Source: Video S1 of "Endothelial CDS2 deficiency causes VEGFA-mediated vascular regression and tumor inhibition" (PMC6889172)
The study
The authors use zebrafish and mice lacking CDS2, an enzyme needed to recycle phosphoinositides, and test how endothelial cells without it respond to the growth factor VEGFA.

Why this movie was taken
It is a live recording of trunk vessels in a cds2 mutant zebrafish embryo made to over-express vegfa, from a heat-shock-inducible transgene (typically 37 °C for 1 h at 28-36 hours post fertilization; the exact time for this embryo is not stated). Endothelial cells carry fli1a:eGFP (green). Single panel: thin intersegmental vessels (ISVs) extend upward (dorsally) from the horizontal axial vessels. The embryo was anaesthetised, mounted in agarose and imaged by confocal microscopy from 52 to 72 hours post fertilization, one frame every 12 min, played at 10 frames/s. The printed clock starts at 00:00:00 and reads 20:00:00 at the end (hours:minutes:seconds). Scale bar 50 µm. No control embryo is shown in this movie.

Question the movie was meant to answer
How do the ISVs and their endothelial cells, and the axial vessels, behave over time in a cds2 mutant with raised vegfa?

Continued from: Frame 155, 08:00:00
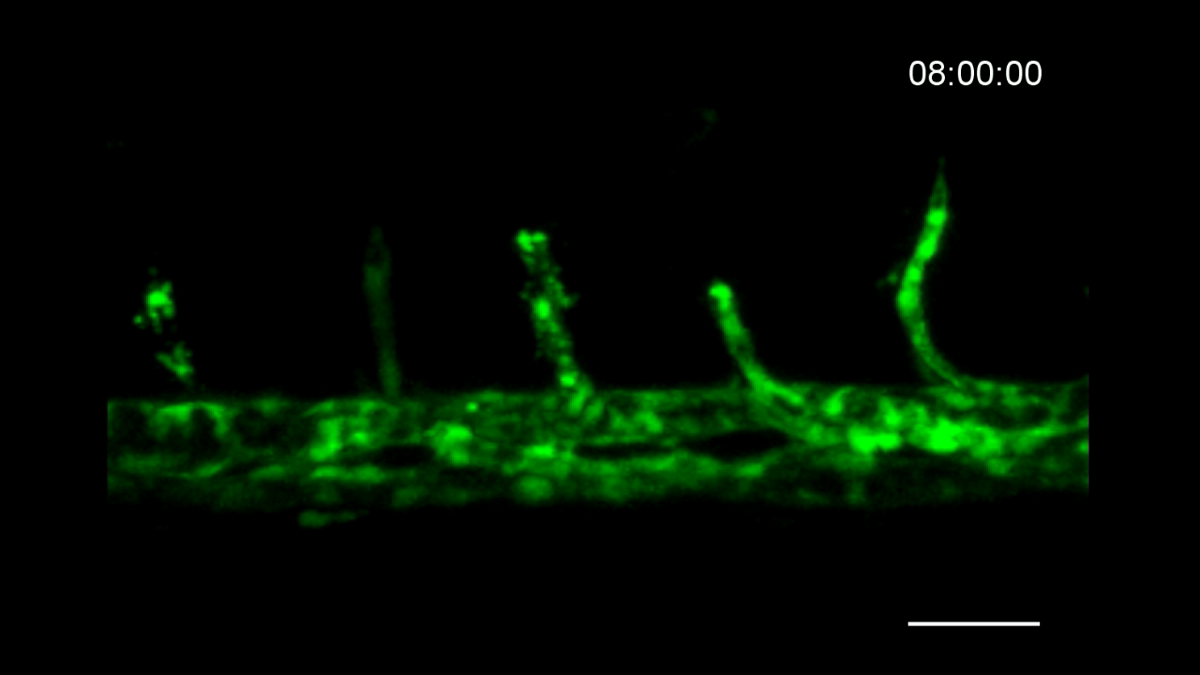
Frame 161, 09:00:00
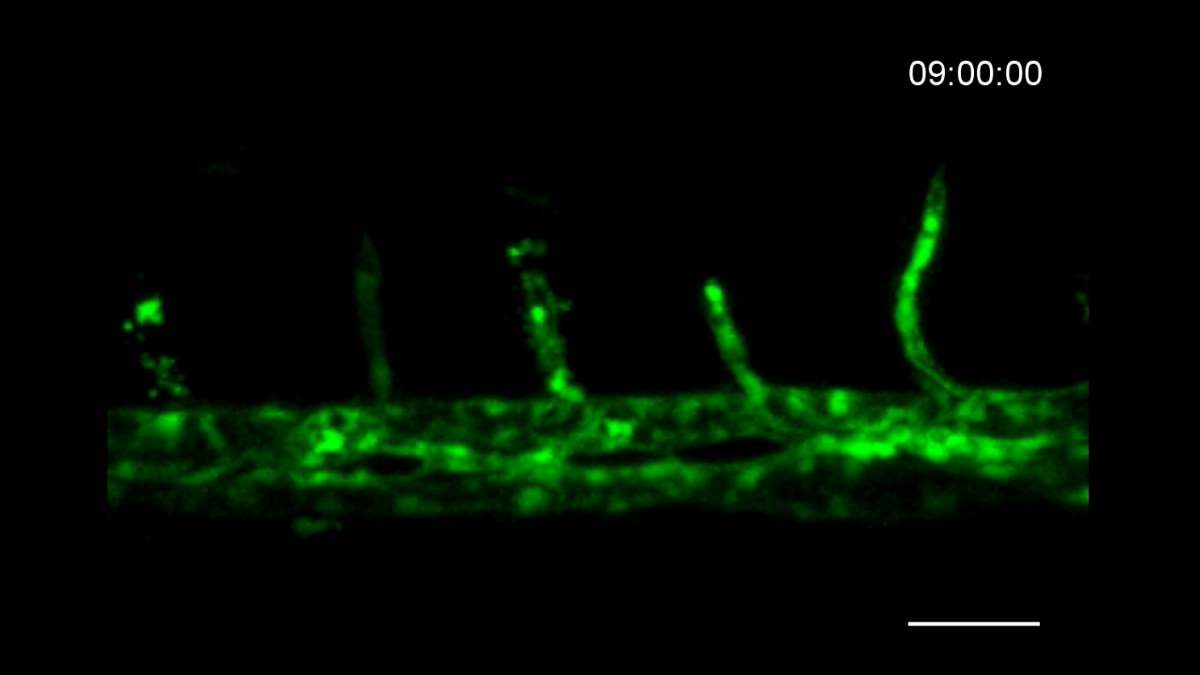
The two fragmenting ISVs now diverge, while the three intact ones nearly stop retracting. In the forked ISV, GFP thins just below the crown from 08:12, and by 09:00 a clear gap leaves the dimming crown as an isolated clump. The stalk below stays rough-edged but attached, around a bright central body, and keeps nearly all its GFP, so the loss is confined to the distal part; perhaps one cell is dying at the tip while another survives beneath it. The shortest ISV fares worse: its upper cluster compacts while its lower one scatters into granules, and neither rebuilds, so irreversible breakdown, probably apoptosis, becomes likelier there.

The particle-flanked ISV extends a faint cap a few micrometres above its bright knob, clearest at 08:24, then loses most of it, so its tip still protrudes without gaining lasting ground. The dim and tallest ISVs hold their heights relative to the slightly shifted axial vessels. The tallest strand's GFP evens out as its weak partner fades.

Faint elongated bodies pass dorsally, one above the severed crown at 09:00. They may be macrophage-like cells, but they move too far between frames to link confidently, and no engulfment is seen. Axial endothelium rearranges yet stays continuous.

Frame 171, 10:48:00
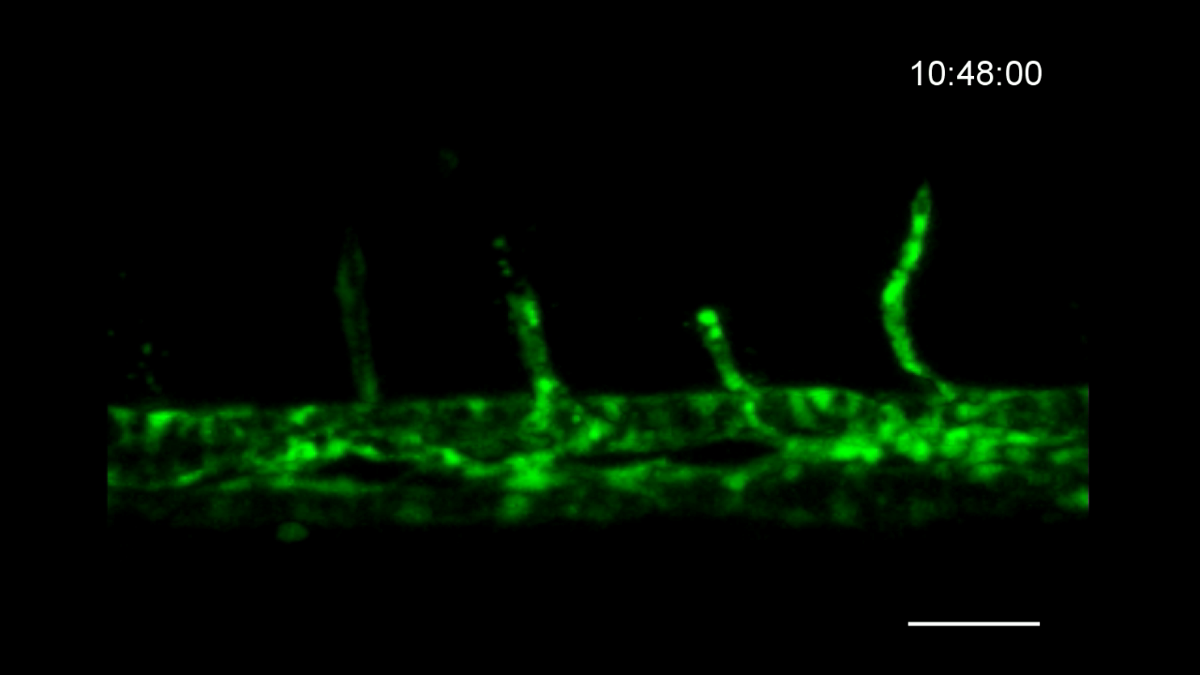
Endothelial cells keep dying back, but the forked ISV now splits into a part that is lost and a part that survives. Its severed crown shrinks to a row of granules, while the stalk below becomes shorter, smoother-edged and more evenly filled with GFP, so some stalk cytoplasm or cells persist and re-compact. The shortest ISV has no such core; its upper cluster scatters by 09:24 and little remains of it by 09:48, through dispersal, unseen clearance or partly drift out of view.

The particle-flanked ISV loses another 10 µm or so, fastest before 09:24, and its knob beads at the tip, perhaps preparing another pinch-off. A tiny tuft at its base appears and fades. The tallest ISV shows the largest excursion: it extends by about 10 µm up to 10:12, then withdraws some 16 µm within 24 minutes, ending below its starting height. Protrusion thus still works but is not sustained, consistent with VEGFA signalling outrunning PIP2 resupply. The dim ISV holds, and the axial endothelium stays continuous.

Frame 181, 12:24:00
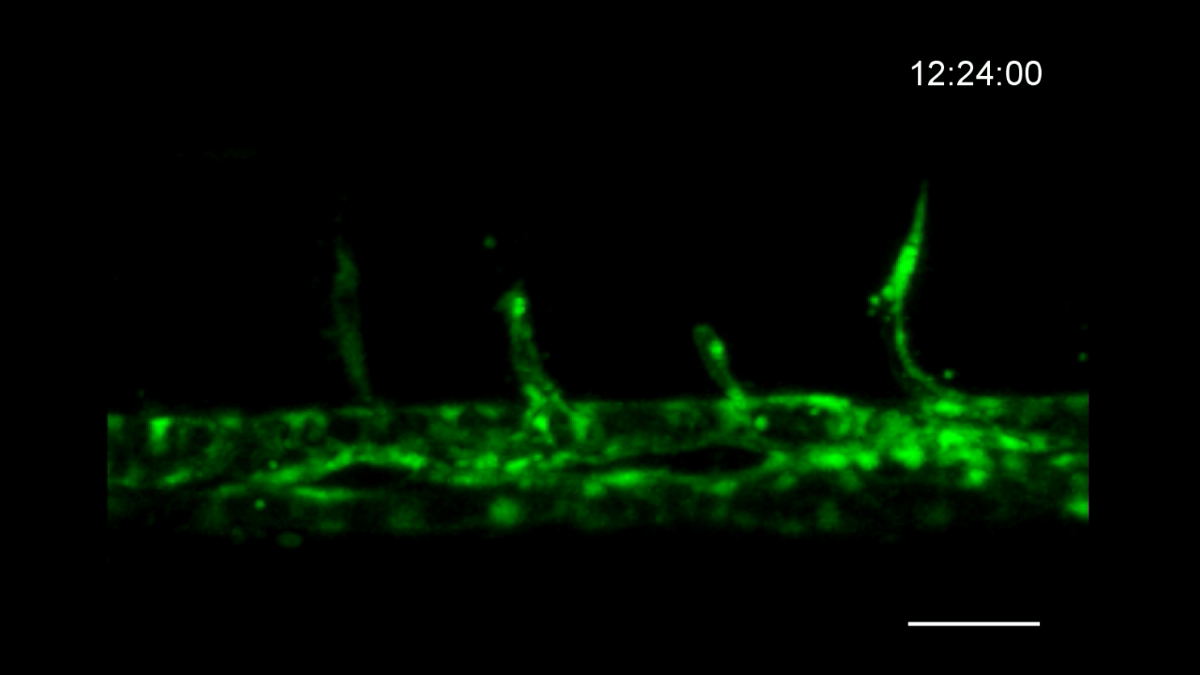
Endothelial cytoplasm is mainly redistributing now, with little further loss of height. In the tallest ISV, the tip makes a brief extension around 11:12, then settles near its starting height while GFP concentrates in the upper part. The lower part thins to a slender stalk, and small particles appear beside the bend and near the base, probably shed fragments. Cytoplasm or a cell body may be moving dorsally, or the lower endothelium may be failing.

The particle-flanked ISV's knob doesn't pinch off, as I suggested it might; it smooths into a rounded tip by 12:00, with only a few micrometres lost. The forked ISV's core persists while its crown granules dwindle to one. Its root develops bright oblique limbs running into the axial endothelium, which may be cells rearranging or settling back into the parent vessel. The dim ISV's body keeps its height, but from 11:36 its edges roughen and small particles come off its tip and flank, some lying nearly 20 µm above it, perhaps early breakdown. The shortest ISV's granules nearly vanish.

The gaps in the axial endothelium show no clear net enlargement, and it remains continuous.

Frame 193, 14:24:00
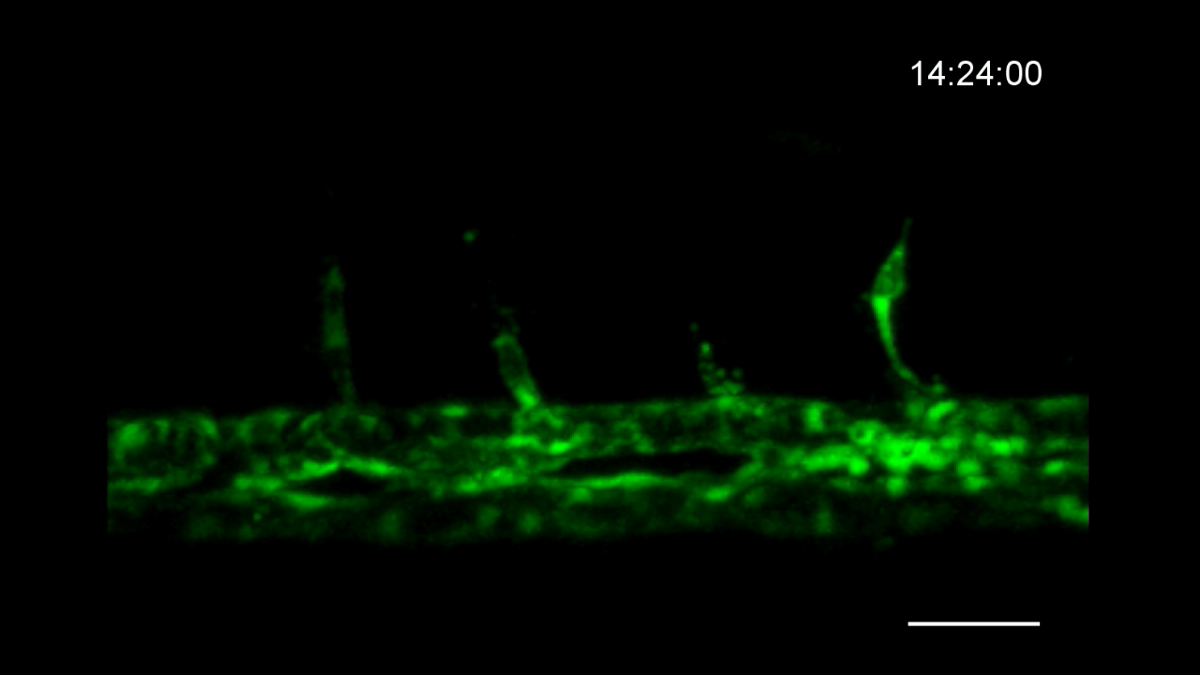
The endothelium enters another phase of abrupt breakdown. The particle-flanked ISV, a smooth finger at 12:24, is already broken at 12:36 and stays a string of granules reaching near its old height, so it disintegrates rather than withdraws. Apoptosis is likely, though still unmarked. Its rounded tip was therefore no sign of recovery.

The forked ISV's surviving core keeps its bright tip until 13:48, then loses it by 14:00. Faint granules remain above a vessel about 16 µm shorter by 14:24, so its re-compaction only delayed loss. The dim ISV shortens by roughly 10 µm and becomes patchy near its base.

The tallest ISV's tip falls about 14 µm as GFP shifts down into the bend and stalk, contradicting my suggestions of dorsal cell movement or a failing lower stalk. By 14:00 its upper part has swollen into a dim, outlined lens, perhaps a vacuole, local lumen or flattened cell.

The main dark gap lengthens within the still-continuous axial endothelium, so the collapse remains ISV-selective.

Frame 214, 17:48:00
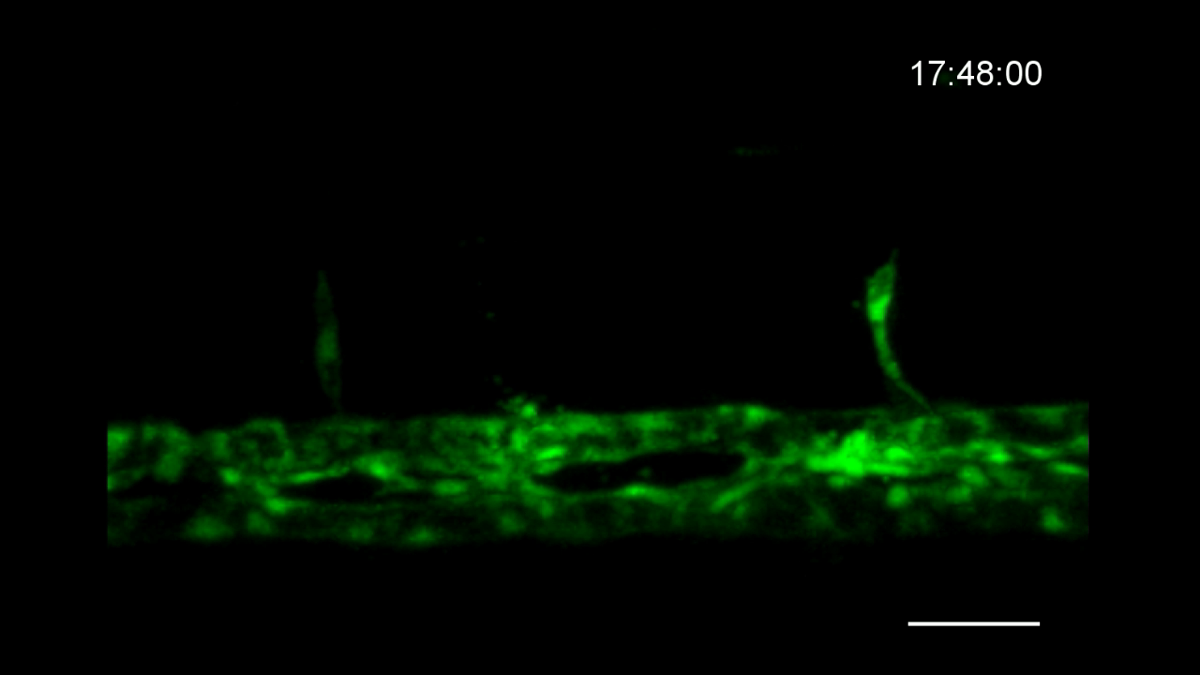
Another ISV is lost, and two now remain. The forked ISV's core is still a narrowing finger at 14:48, but by 15:00 it has collapsed into bright granules at its root. Most fade or disperse over the next hours, leaving a small clump against the axial endothelium. Collapse within a single 12-minute interval looks more like apoptotic fragmentation than cells migrating back, although some cytoplasm could have joined the parent vessel. The particle-flanked ISV's granules are nearly gone by 16:48, and the lone crown particle fades by 17:24. Phagocytes may be clearing them, but no engulfment is visible.

The tallest ISV's apical spike shortens by 14:48 and then persists only as a thin tip of varying length, the vessel losing roughly 9 µm overall. Its swollen lens narrows and GFP concentrates at the bend, so a stable lumen is unlikely. The dim ISV keeps its height while slimming into a smooth spindle, weakening my suggestion of early breakdown.

The axial endothelium remodels around an enlarging gap and stays continuous, so raised vegfa without CDS2 still spares it from the breakdown seen in ISVs.

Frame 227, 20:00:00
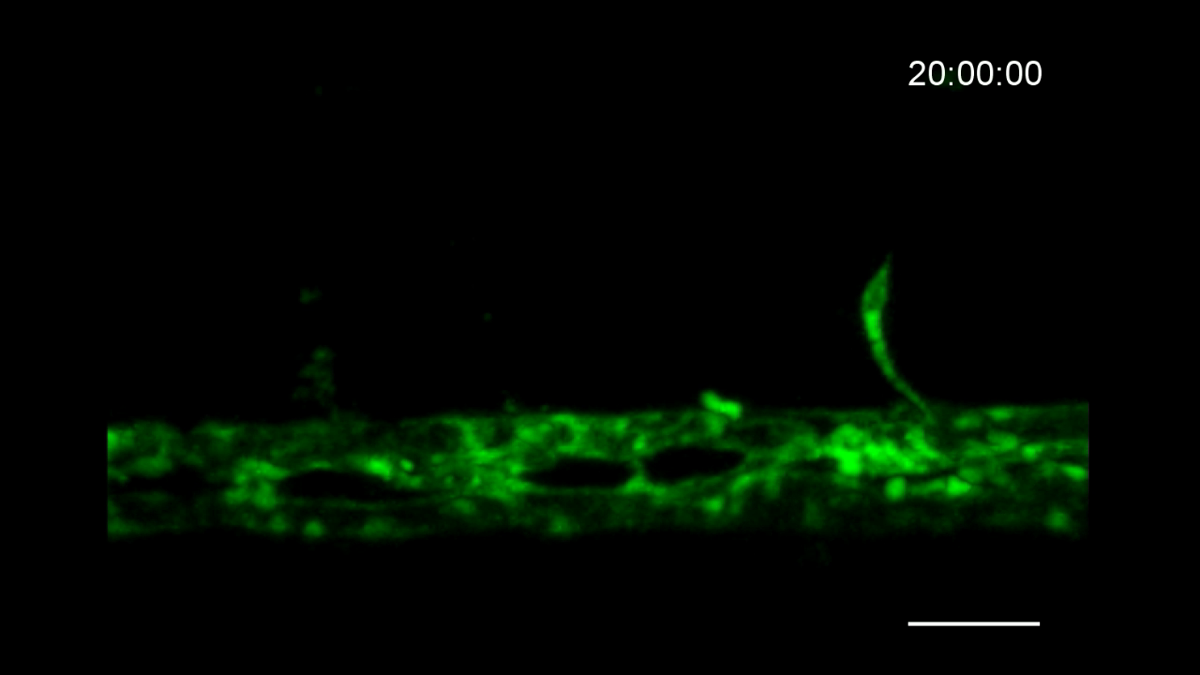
The endothelium of the dim ISV now fragments, leaving one continuous ISV at the end of the recording. Its smooth spindle is constricted at 18:12 and by 18:24 has broken into a distal particle and a basal remnant, which turns granular. The spindle I read as evidence against early breakdown was therefore only a pause, and apoptosis remains likely but unmarked. The forked ISV's root clump has dispersed to faint granules.

The tallest ISV keeps its height within a few micrometres and its GFP evens out, but earlier pauses ended in sudden collapse, so this is not proof of recovery.

The axial endothelium is still remodelling: a bridge divides the main dark gap by 19:48, perhaps from cells meeting across it. A bright body, distinct in the dorsal wall from 19:00, travels about 20 µm along it in an hour and ends as a small two-lobed bulge near the former root of the particle-flanked ISV. That movement, about 0.3 µm/min, suggests a migrating cell more than a new sprout growing in place; whether it is endothelial is unknown.

Over 20 hours, ISVs both retract and disintegrate while axial vessels persist. This fits VEGFA signalling outrunning PIP2 resupply, but without a control embryo the movie cannot prove that cause.

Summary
Endothelial cells build ISVs by sprouting from the axial vessels under VEGFA, whose receptor signals by consuming PIP2. CDS2 supports PIP2 resynthesis, so this embryo, heat-shocked at 28 hours post fertilization according to the movie's title card, combines a strong demand with poor resupply; lipid levels were not measured here. In CDS2-deficient human endothelial cells, VEGFA does lower PIP2 over hours (PMC7058007).

At 00:00 (52 hours post fertilization) five ISV sites stood separate, without a continuous DLAV. Over the first 6.5 hours most withdrew their dorsal endothelium, shed fragments and sent out short-lived processes, so protrusion persisted but gained no lasting ground. Breakdown then came vessel by vessel: the shortest ISV fragmented by 07:12, the forked ISV lost its crown by 09:00 and its core between 14:48 and 15:00, the particle-flanked ISV broke up by 12:36 and the dim one by 18:24. Their granules dispersed or were cleared unseen. The tallest ISV lost its weaker strand and fell from about 103 to 58 µm, yet remained continuous at 20:00. The axial endothelium remodelled around dark gaps but never broke up. The authors' closing marks give 17 µm for what remains of the dim ISV and point to a bulge near the particle-flanked ISV's former root.

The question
With raised vegfa and no CDS2, ISVs regress: they retract unevenly toward the axial vessels, then mostly disintegrate, while the axial vessels persist. Comparing 00:00 with 20:00 shows the outcome; 03:48 and 06:24 show withdrawal, and 07:12, 12:36, 15:00 and 18:24 show abrupt collapse. The movie answers the descriptive question clearly for these few vessels in one embryo. It answers the cause only partly. In the paper's companion movie, a cds2 mutant with endogenous vegfa, imaged at 36-52 hours, also sheds ISV tips but keeps most of its ISVs. That supports a vegfa effect, but the ages differ, and no wild-type control with raised vegfa is shown, so phototoxicity or poor embryo health remains possible. Apoptosis and PIP2 shortage are inferences here; another companion movie, with labelled nuclei, shows endothelial nuclei moving back to the axial vessels and others fragmenting. The final ISV's fate, and the growth before 52 hours, lie outside the recording.

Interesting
1. ISVs collapse abruptly, sometimes between consecutive 12-minute frames, and at different times, often after holding their height for hours. Normal zebrafish ISV regression can occur by migration without evident death (PMC4401640), so this mode is unusual. Each vessel may cross its own survival threshold. The timing is clear; the cause is uncertain. A live caspase or annexin V reporter alongside a PIP2 sensor could show whether PIP2 falls before death, with caspase inhibition testing necessity.

2. Axial endothelium survives beside dying ISVs, and by 19:48 a bridge divides its main dark gap. Flow, mural support or lower VEGFA signalling might protect it. Selectivity is clear within this field; the mechanism is a guess, and the gaps could be lumens or inter-vessel spaces. Flow tracers, flow arrest and an ERK reporter could separate these.

3. Motile GFP-positive cells, possibly macrophage-like, pass ISVs early, at about 2-3 µm/min, and debris later vanishes. They might clear it, but no engulfment is visible. I am moderately sure of the cell type and unsure of the role. An mpeg1 reporter with macrophage depletion would test whether macrophages clear the debris or promote regression.

